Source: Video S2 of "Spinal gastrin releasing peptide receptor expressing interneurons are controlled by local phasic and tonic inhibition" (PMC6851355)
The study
The authors use patch clamp recording, calcium imaging and analysis of published single-cell RNA data to ask which local inputs regulate dorsal horn neurons that express the gastrin-releasing peptide receptor (GRPR).

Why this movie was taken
It belongs to the baseline recordings, made in running artificial cerebrospinal fluid before any test peptide. Adult Grpr-Cre mice received spinal injections of a Cre-dependent AAV9 carrying the calcium sensor GCaMP6f, so labelled cells are Grpr-Cre neurons; the greyscale signal is GCaMP6f fluorescence, brighter when calcium rises. Four labelled panels: intact spinal cord (top left), coronal slice (top right), sagittal slice (bottom left), horizontal slice (bottom right). Slices are 300 µm thick; imaging was of superficial dorsal horn neurons under blue LED light with a camera. The methods give acquisition at 2 frames per second, but playback speed is not stated and the video is said to be on repeat. No clock or scale bar is visible.

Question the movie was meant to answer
Do these neurons show calcium changes without added stimulation, and how do the four preparations compare?

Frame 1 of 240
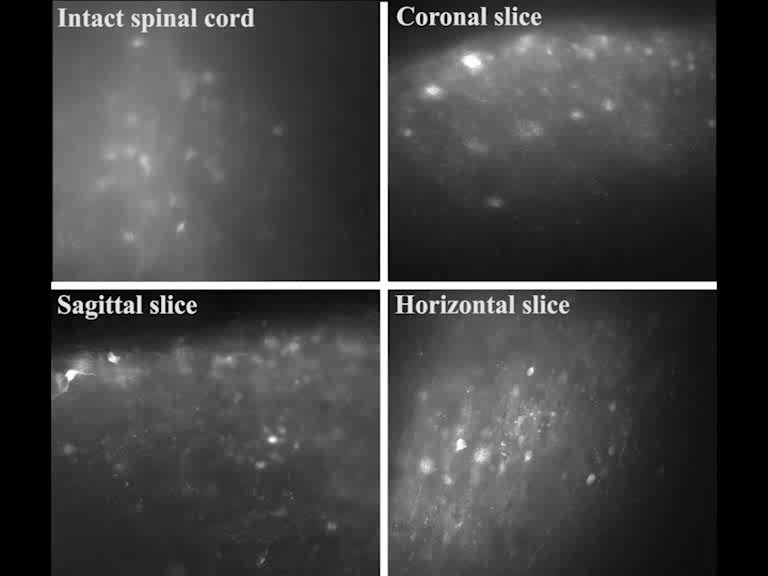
Grpr-Cre neurons of the superficial dorsal horn are resting in plain artificial cerebrospinal fluid, and the question is whether they stay quiet or raise calcium without added stimulation. In other work these mostly excitatory interneurons relay itch: peptide or glutamatergic input depolarises them, spikes open voltage-gated calcium channels, and calcium binding brightens GCaMP6f before pumps and buffers restore baseline over roughly a second. Spontaneous transients would therefore imply intrinsic firing or ongoing local synaptic drive.

Labelled somata crowd beneath the dorsal surface in the coronal and sagittal slices, with fewer deeper, as expected for a largely superficial population. The horizontal slice shows scattered somata among fine puncta and streaks, probably neurites, whereas cells in the intact cord look blurred because light scatters through overlying tissue. Each cut spares different connections: the intact cord keeps local circuitry most complete, and sagittal and horizontal slices should preserve more rostrocaudal processes than coronal ones.

A few somata already outshine their neighbours, including a sagittal neuron near the surface whose processes are filled with signal. They may be caught mid-transient, but strong sensor expression or calcium overload in a cut-damaged cell would look the same; one frame cannot separate these. Only brightness that rises and falls will show activity.

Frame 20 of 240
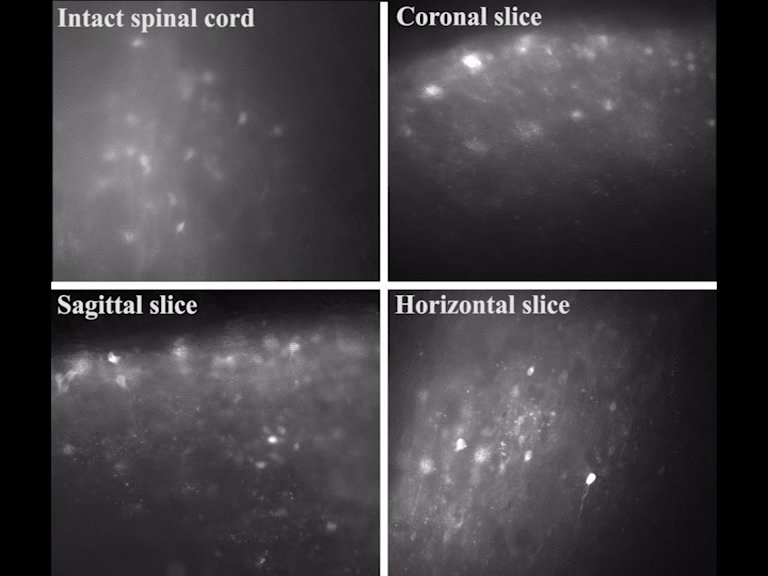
Individual GRPR neurons are raising and clearing calcium without added stimulus, and the changes occur in all four preparations. The sagittal neuron with filled processes fades within about ten frames, so it was probably caught late in a transient; stable overload from cutting damage now looks unlikely. A deeper coronal neuron also fades almost to background. Later, a dim soma in the horizontal slice flares and its neurite lights up, as expected if spikes open voltage-gated calcium channels in soma and process together. Other neurons rise near the sagittal surface, and one emerges in the intact cord, so activity does not depend on slicing.

The neurons rise and fall at different times while many neighbours hold steady, which argues against a lighting or focus change and gives no sign of network-wide synchrony. Intrinsic firing or sparse local excitation could each explain this. The somata that stay bright, including two coronal ones, may simply hold more sensor or sustained calcium.

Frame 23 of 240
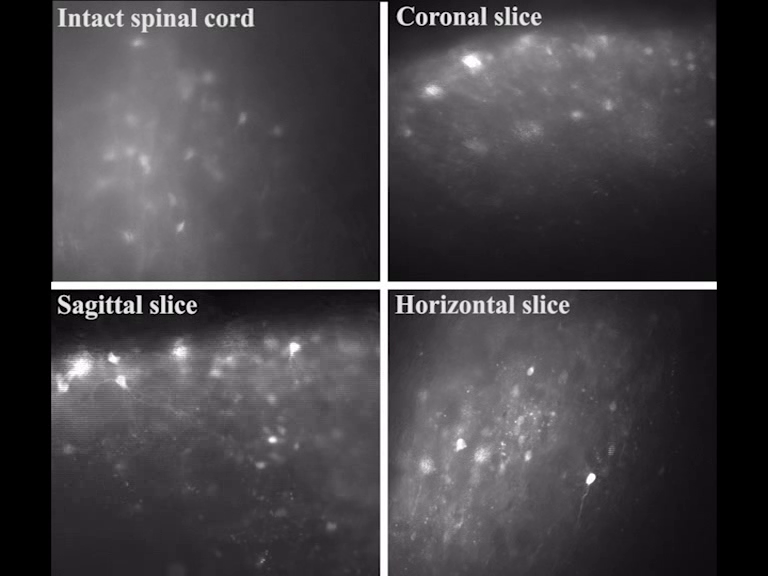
A group of GRPR neurons along the dorsal edge of the sagittal slice now raises calcium almost together. The cluster at one end, a soma with a long process just below the bright edge neuron, and a soma farther along the edge all jump within about two frames, and their fine neurites fill with signal. By the latest frame the neurites and surrounding neuropil are already dimming slightly, so the rise is fast and the decay slower, as expected for GCaMP6f after a burst of spikes.

The event has a lead-in: the long-process soma was already climbing over the preceding ten frames or so, and the far soma starts to rise at 19–20, before the main jump at 21–22. A cut in the clip would not produce such a ramp, and the bright deeper soma and the other three preparations barely change, which argues against a lighting shift. Near-simultaneous onset suggests shared excitation, probably glutamatergic input from common local partners or coupling among these neurons. In other work GRPR neurons are all glutamatergic and receive excitatory synapses from one another [PMC9756441, PMC10742631]. It corrects my earlier remark that there was no sign of synchrony, at least for this superficial group. The flared horizontal neuron stays bright, consistent with continued firing or slow calcium clearance.

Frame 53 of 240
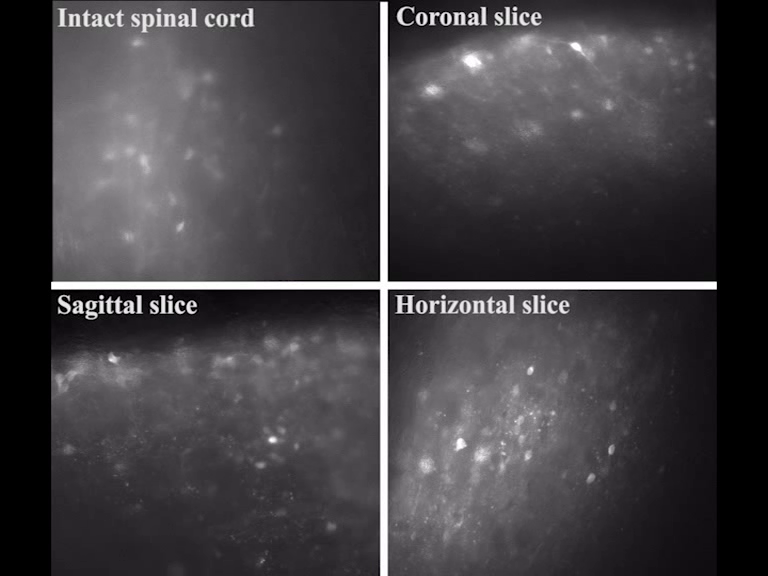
The sagittal GRPR neurons are clearing calcium from their shared burst when part of the group fires together again, at frames 33–34. The end cluster and a blurred soma partway along the same edge jump within two frames, the adjoining end somata rise a little, and the far soma, already dim, barely responds. This partial event comes only about 12 frames after the full one, so these cells can re-fire before their earlier calcium has cleared; local excitation or a weaker shared input would both fit. The long-process soma stays bright for some 25 frames before fading almost to background, so members of one burst stop at different times.

The flared horizontal neuron loses its neurite signal before its soma dims, as expected if thin processes, with more membrane per volume, extrude calcium faster, although its soma is bright enough to saturate the display, which exaggerates the lag. A neuron near it fires briefly at about 26 and 52. The one active intact-cord neuron returns to baseline by about 38. In the coronal slice, the deep neuron is active again from about 28 to 48, a small superficial neuron gives a brief transient at 43, and another superficial neuron flares from about 43 and fills a process running deeper. Activity thus passes among cells without visible spread. The deeper sagittal soma and two coronal somata remain steadily bright, making high sensor load or sustained calcium likelier than transients.

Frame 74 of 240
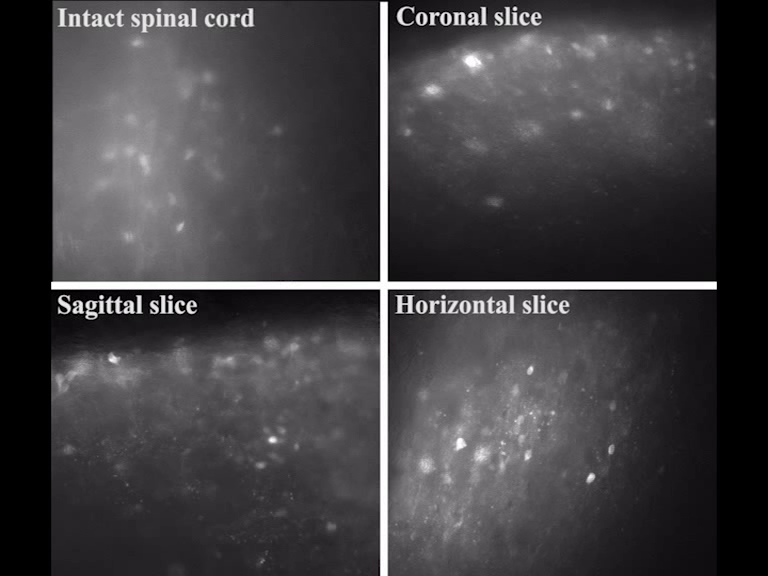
Single GRPR neurons keep firing in turn, with no repeat of the shared sagittal onset. The same outlying horizontal neuron that flared near frame 20 jumps in calcium again at about 58–60, briefly filling its neurite, then declines slowly. Its neurite again fades before its soma, supporting faster clearance from thin processes. Its neighbour, which fired near 26 and 52, fires briefly again at 73–74.

The superficial coronal neuron that flared earlier loses about two thirds of its rise by frame 67 and is near background by 74; its deep-running process goes dark sooner, by about 60. Two other coronal neurons then rise, one at the lateral edge of the field from about 62 and the recurrently active deep one from 67. They lie far from the cell that faded, so independent firing or separate synaptic inputs seem likelier than a spreading wave. The small superficial coronal neuron gives another brief transient at 65, 22 frames after its last. Such even spacing hints at an intrinsic rhythm: in other mouse dorsal horn slices, most regularly firing neurons kept firing when synapses were blocked [PMC6021406].

The blurred sagittal soma rises around frames 63–67 and fades again, another cycle that suggests recurrent bursting, whether intrinsic or synaptically driven. Intact-cord neurons hold steady; scattering could hide small transients there, so this does not show they are silent.

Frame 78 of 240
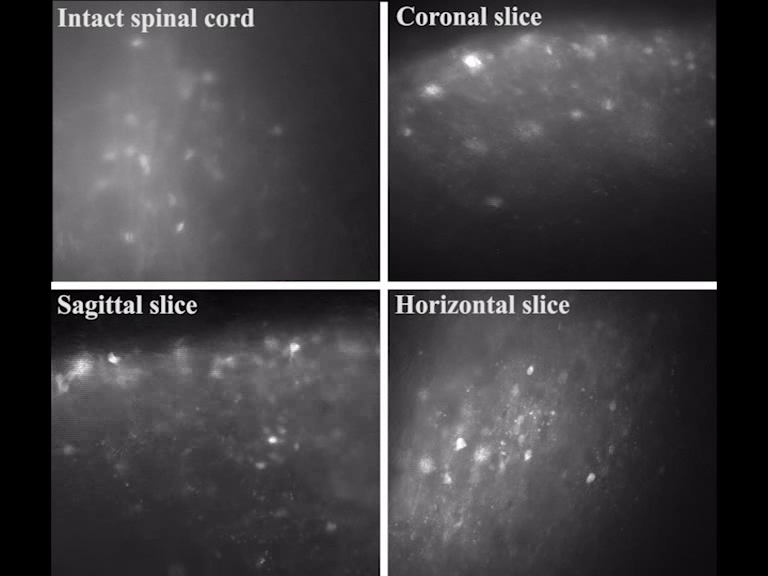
The superficial sagittal GRPR neurons fire together again, so the shared activation is recurrent. Between frames 74 and 76 the end cluster, a soma partway along the dorsal edge and another farther along jump in calcium. The farthest soma fills branching processes that run deeper, and the surrounding neuropil brightens, probably from many out-of-focus neurites loading at once. Decay starts within a frame or two: by frame 78 the processes and neuropil have largely faded while the end cluster and far soma remain elevated, again fitting faster clearance from thin processes.

The already bright edge soma and deeper soma barely change, which favours a real event in selected cells over a flash or clip cut. Common excitatory drive, or mutual excitation that builds and then collapses, could explain it; imaging alone cannot choose.

No matching burst appears in the other preparations, which are separate recordings. In the horizontal slice, one outlying neuron ends its brief discharge while a neuron within the main group climbs steadily from about 73, a much slower rise that suggests building tonic firing. Coronal and intact-cord neurons hold steady.

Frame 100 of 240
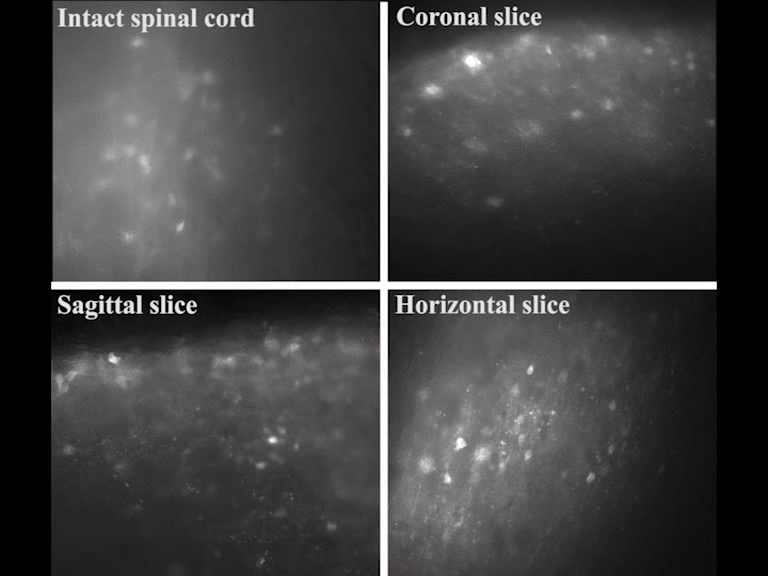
The sagittal GRPR neurons have ended their second full shared burst and gone quiet as a group. The end cluster and the far soma lose most of their calcium by about frames 82–85, then stay low through frame 100. None shows the long plateau that one cell held after the first burst, so this activation was probably briefer, with cells falling silent together and extruding calcium. A loss of shared excitation or a refractory phase after strong firing could each explain the pause.

The deeper coronal neuron shows a full cycle: it dims from about frame 85, nears background by 89–93 and brightens again by 96–100 while its neighbours hold steady. Having faded and risen earlier too, it appears to fire repeatedly on its own schedule, by intrinsic bursting or private synaptic input. The small superficial coronal neuron fires briefly at 85, its fourth transient at gaps of 20–23 frames, so its rhythm is close to regular.

Horizontal neurons differ in firing mode. The climbing main-group neuron reaches a plateau by about 82 and holds it, the outlying neuron from 58–60 continues its slow decline, and its neighbour fires briefly again at about 96. Intact-cord neurons show no clear transient.

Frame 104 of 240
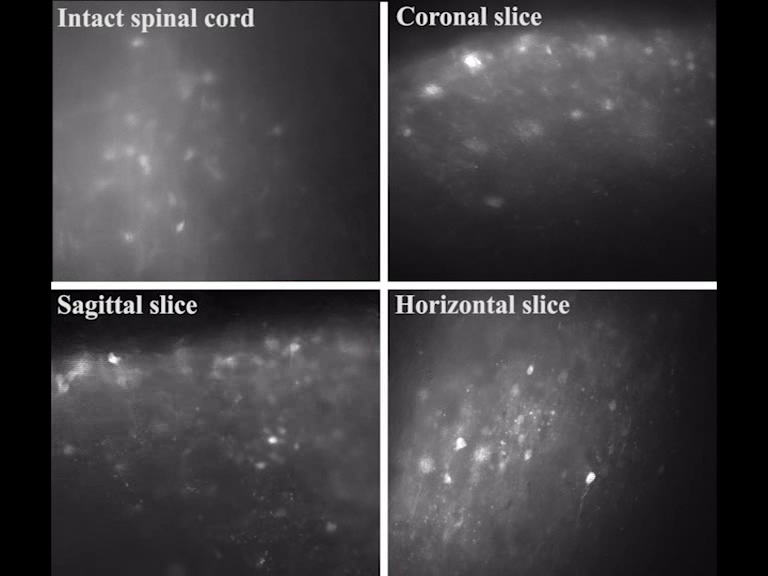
The superficial sagittal GRPR neurons fire together a third time as a full group, ending their pause. The end cluster and the far soma jump within a frame or two (101 to 102), the neuropil around the cluster brightens, and a short process under the far soma fills. Both cells are already dimming by frame 104, so this burst is probably brief. The steadily bright edge soma and deeper soma again barely change, which supports repeated recruitment of the same subset. The gap of roughly 26 frames is about half that between the first two full bursts, and a partial burst fell between those, so the trigger is not strictly regular. Shared excitatory input arriving irregularly, or a local network that re-ignites once it recovers, would both fit.

In the horizontal slice, the outlying neuron that flared near 20 and 60 fires again at frame 103, and its thin neurite lights with the soma, consistent with spiking that opens calcium channels in both. Its nearness in time to the sagittal burst is coincidental, since the recordings are separate. The small rhythmic coronal neuron also fires at 103. Intact-cord neurons hold steady, and most coronal neurons do too.

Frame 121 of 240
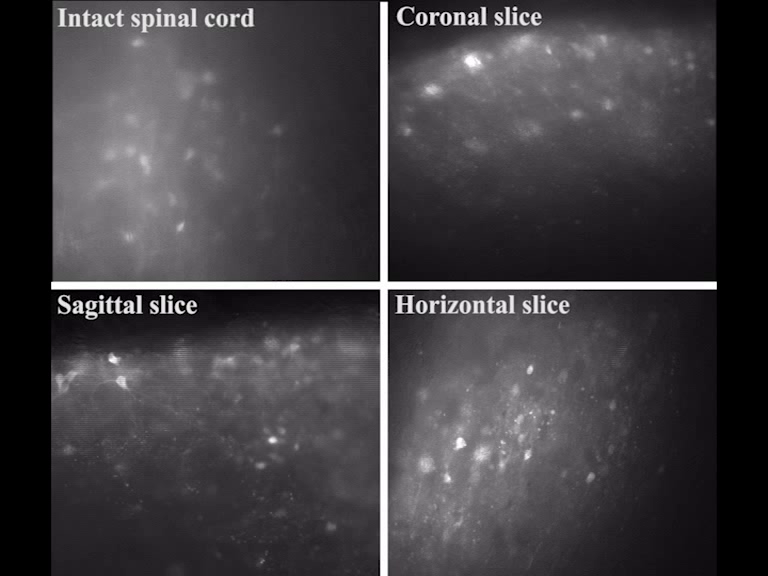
The third full sagittal burst dies away, and individual GRPR neurons now fire without the rest of the group. A neuron partway along the dorsal edge switches on within two frames at 106–107, holds its calcium for about five frames and fades by 115, while the end cluster and far soma keep falling. The soma just below the steadily bright edge neuron then begins a gradual climb from about 113, and by 121 it is bright, with calcium filling thin processes along the edge and deeper into the slice. It is probably the long-process cell that held a plateau after the first burst. The abrupt and the ramping rises suggest that cells near or within the group can also fire alone, through intrinsic excitability or private input, though the ramp could be early recruitment to another group event.

In the horizontal slice, the outlying neuron loses its neurite signal by about frame 110 while its soma dims but stays visible, again fitting faster clearance from thin processes; its neighbour fires briefly at 114–117. The deeper coronal neuron fades to background by about 115–118, ending another of its independent cycles. Intact-cord neurons hold steady.

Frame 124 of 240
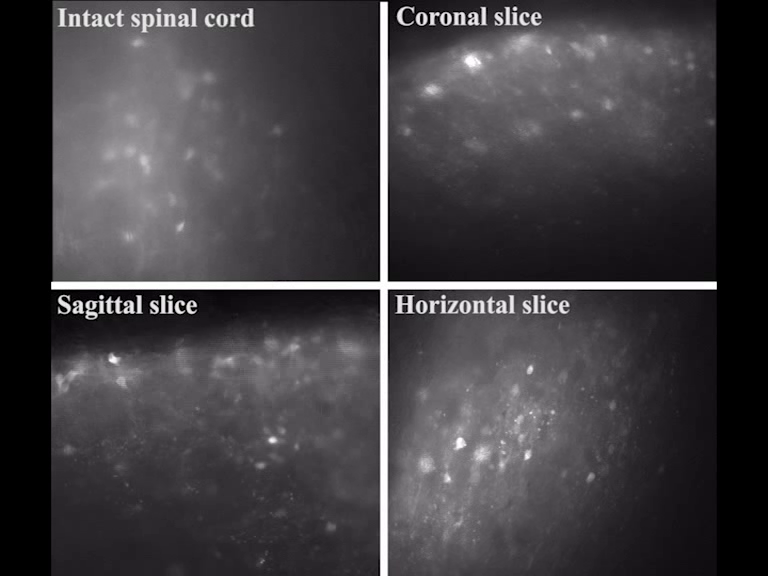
The long-process sagittal GRPR neuron stops firing and clears its calcium quickly, just as part of the group fires weakly together. At frame 122 a blurred soma midway along the dorsal edge jumps, the end cluster and its neighbouring somata rise slightly with it, and the superficial neuropil brightens toward the far end; all of them decline over the next two frames. The cluster's rise is only about a fifth of that in a full burst, so this looks like a partial event: a weaker shared drive or recruitment of only some members.

The long-process soma peaks in the same frame, drops at 123 and again by 124, and its thin processes lose their signal with it. Its ramp began well before the weak group event but ended with it, so whatever ends group activity may also have stopped this cell, although one coincidence cannot show that. After the first shared burst the same cell, if identified correctly, held a plateau for some 25 frames, so the length of its discharge varies. Intact-cord and most coronal and horizontal neurons hold steady.

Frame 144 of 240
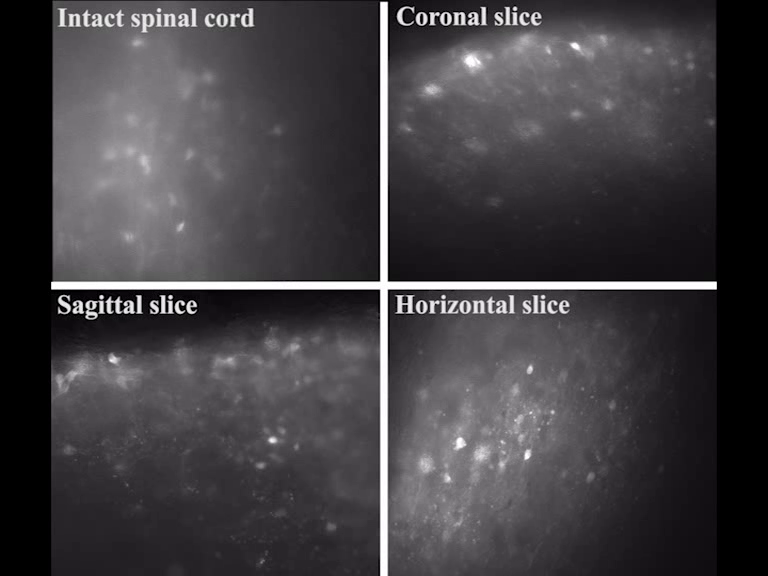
Individual GRPR neurons again take turns firing, with no shared sagittal burst. In the coronal slice, a superficial neuron is raising calcium by frame 127, and by 131–137 its deep-running process has filled. By 144 the process has mostly cleared while the soma stays bright, again fitting faster extrusion from thin processes. It lies where the earlier flaring cell lay, so its firing recurs after a long silence. The deep coronal neuron is active again from about 137 and dims by 144; it lies well below the dense band, so separate drive seems likelier than spread. The small rhythmic coronal neuron fires again at 129.

In the sagittal slice, two neighbouring neurons brighten around 134–137 and then fade: an end-cluster neuron with a thick process along the edge, and, slightly later, the long-process soma. Somata farther along the edge hold steady, which favours local or intrinsic excitation over a group event. A horizontal neuron near the field's edge fires at 127 and is nearly dark by 134, a brief discharge, whereas one within the main group switches on at about 130 and is still bright at 144, a sustained one. Intact-cord neurons show no clear transient.

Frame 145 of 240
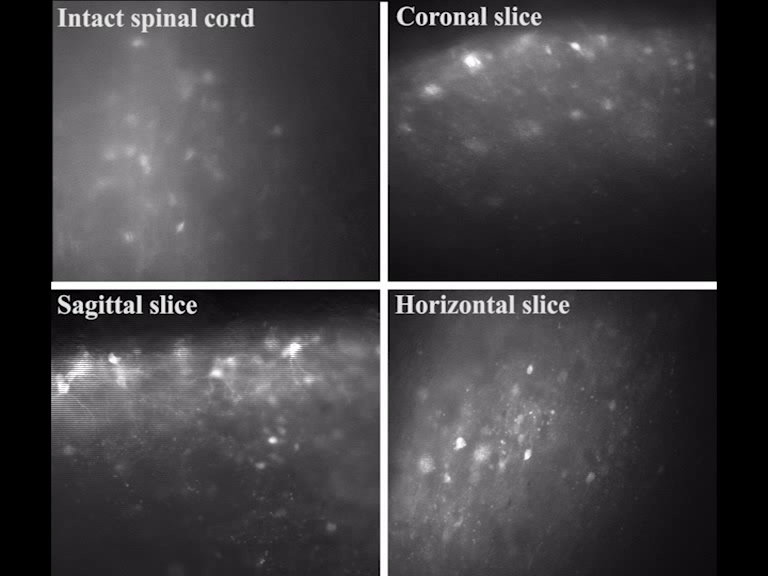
The superficial sagittal GRPR neurons fire together a fourth time as a full group, and the whole group switches on within a single frame. The end cluster, a soma partway along the dorsal edge and the far soma all jump in calcium. Thin processes running deeper from each fill with signal, as expected if spikes open calcium channels in soma and dendrites alike, and the superficial neuropil brightens too. The soma just below the edge neuron also rises, so the probable long-process cell joins the group as well as firing alone. Fine line striping shows that this frame mixes two video fields, and in the less advanced one the far and partway somata are near their peaks while the end cluster is only about halfway. The cluster therefore lags by less than a frame, through later recruitment or slower build-up of calcium.

The deeper bright soma stays flat, again arguing against a flash. The gap since the last full burst is about 43 frames, with a weak partial event near 122 between them, supporting irregular triggering and variable recruitment. Common input that reaches some cells' threshold sooner, and rapid mutual excitation, both remain possible. The other three preparations hold steady.

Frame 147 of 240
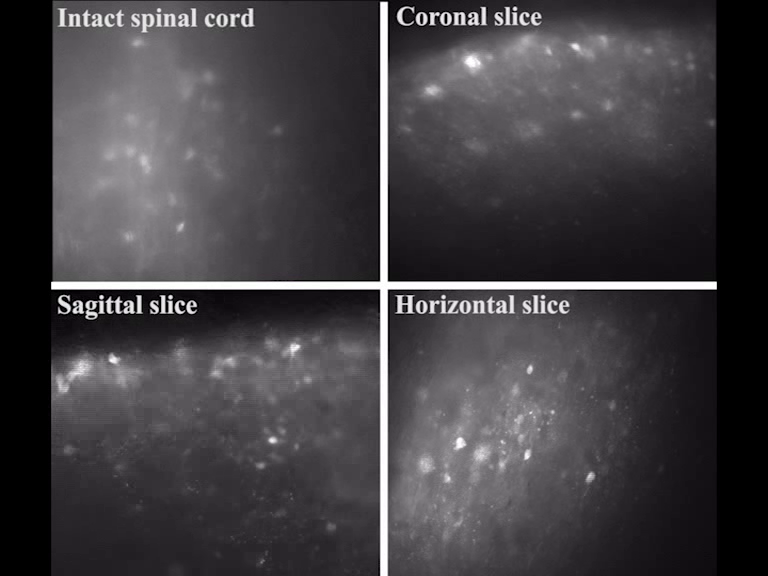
The superficial sagittal GRPR neurons end their fourth shared burst almost as soon as it starts and are already clearing calcium. The thin processes that filled at 145 are fainter at 146 and nearly gone by 147, and the neuropil dims with them. The soma partway along the edge and the one just below the edge neuron drop sharply, while the end cluster and far soma dim but stay elevated. Such a rapid fall in most members suggests only a short volley of spikes, possibly cut off by inhibition, depressed synapses or refractoriness, none of which is visible here. The probable long-process cell shows no plateau this time, so group recruitment alone does not set how long it fires.

In the horizontal slice, a neuron apart from the main group begins to brighten at 146 and is clearly bright at 147, while its neighbours hold steady. It is probably the cell that flared at 103, firing again on its own schedule. Coronal and intact-cord neurons show no clear new transient.

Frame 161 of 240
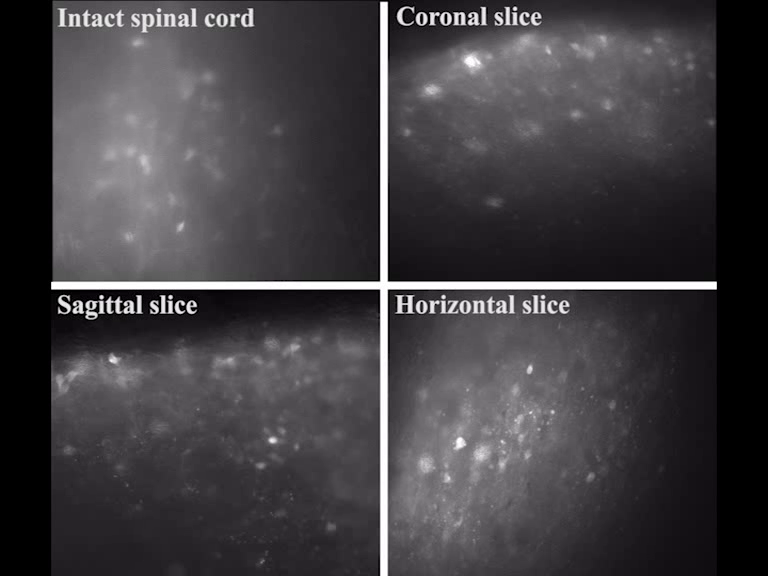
The superficial sagittal GRPR neurons finish clearing the calcium from their fourth shared burst and fall quiet as a group. The far soma drops sharply by frame 149 and the end cluster fades by about 152, with no new joint rise through 161. A short volley of spikes followed by lost excitation or refractoriness would fit, as after the earlier bursts.

In the coronal slice, the superficial neuron with the deep-running process, active since about frame 127, returns close to background by 161. Its discharge therefore far outlasts the sagittal volleys. A neuron well below the dense band switches on by frame 159 and stays bright at 161. It is probably the deep cell that fired around 137, again recruited without visible spread from above.

In the horizontal slice, the isolated neuron that flared at 147 declines gradually, while one within the main group loses most of its calcium, suggesting that both are slowing or stopping firing independently. Intact-cord neurons show no clear transient.

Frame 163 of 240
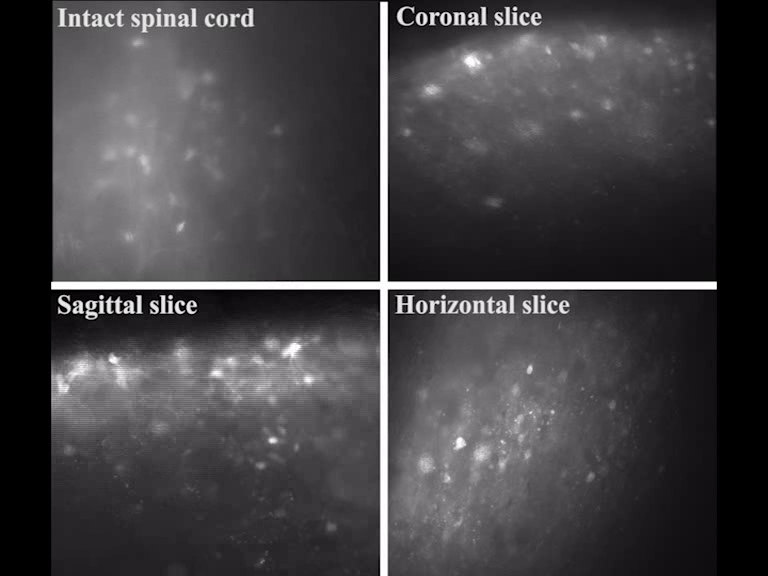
The superficial sagittal GRPR neurons fire together a fifth time, and here the group seems to switch on in steps. At frame 162 the soma partway along the dorsal edge and the far soma jump, with thin processes around them filling, while the end cluster has barely risen. By 163 the end cluster and the soma below the edge neuron are bright too, along with another soma slightly deeper beyond the partway cell, and the neuropil brightens along most of the edge. Frame 162 mixes two video fields; in its newer field the partway soma is almost at its peak and the cluster below a fifth of its own. The cluster's lag is the same in direction as in the fourth burst but larger, though still under about one frame.

Such a stagger could reflect excitation passing along the rostrocaudal axis, or common input that brings some cells to threshold sooner; the lag alone cannot separate these. The gap of about 17 frames is the shortest yet between full bursts. With the partial event only 12 frames after the first burst, it shows that any refractory phase can be brief. The deeper bright soma stays flat, again arguing against a flash, and neurons in the other preparations hold steady.

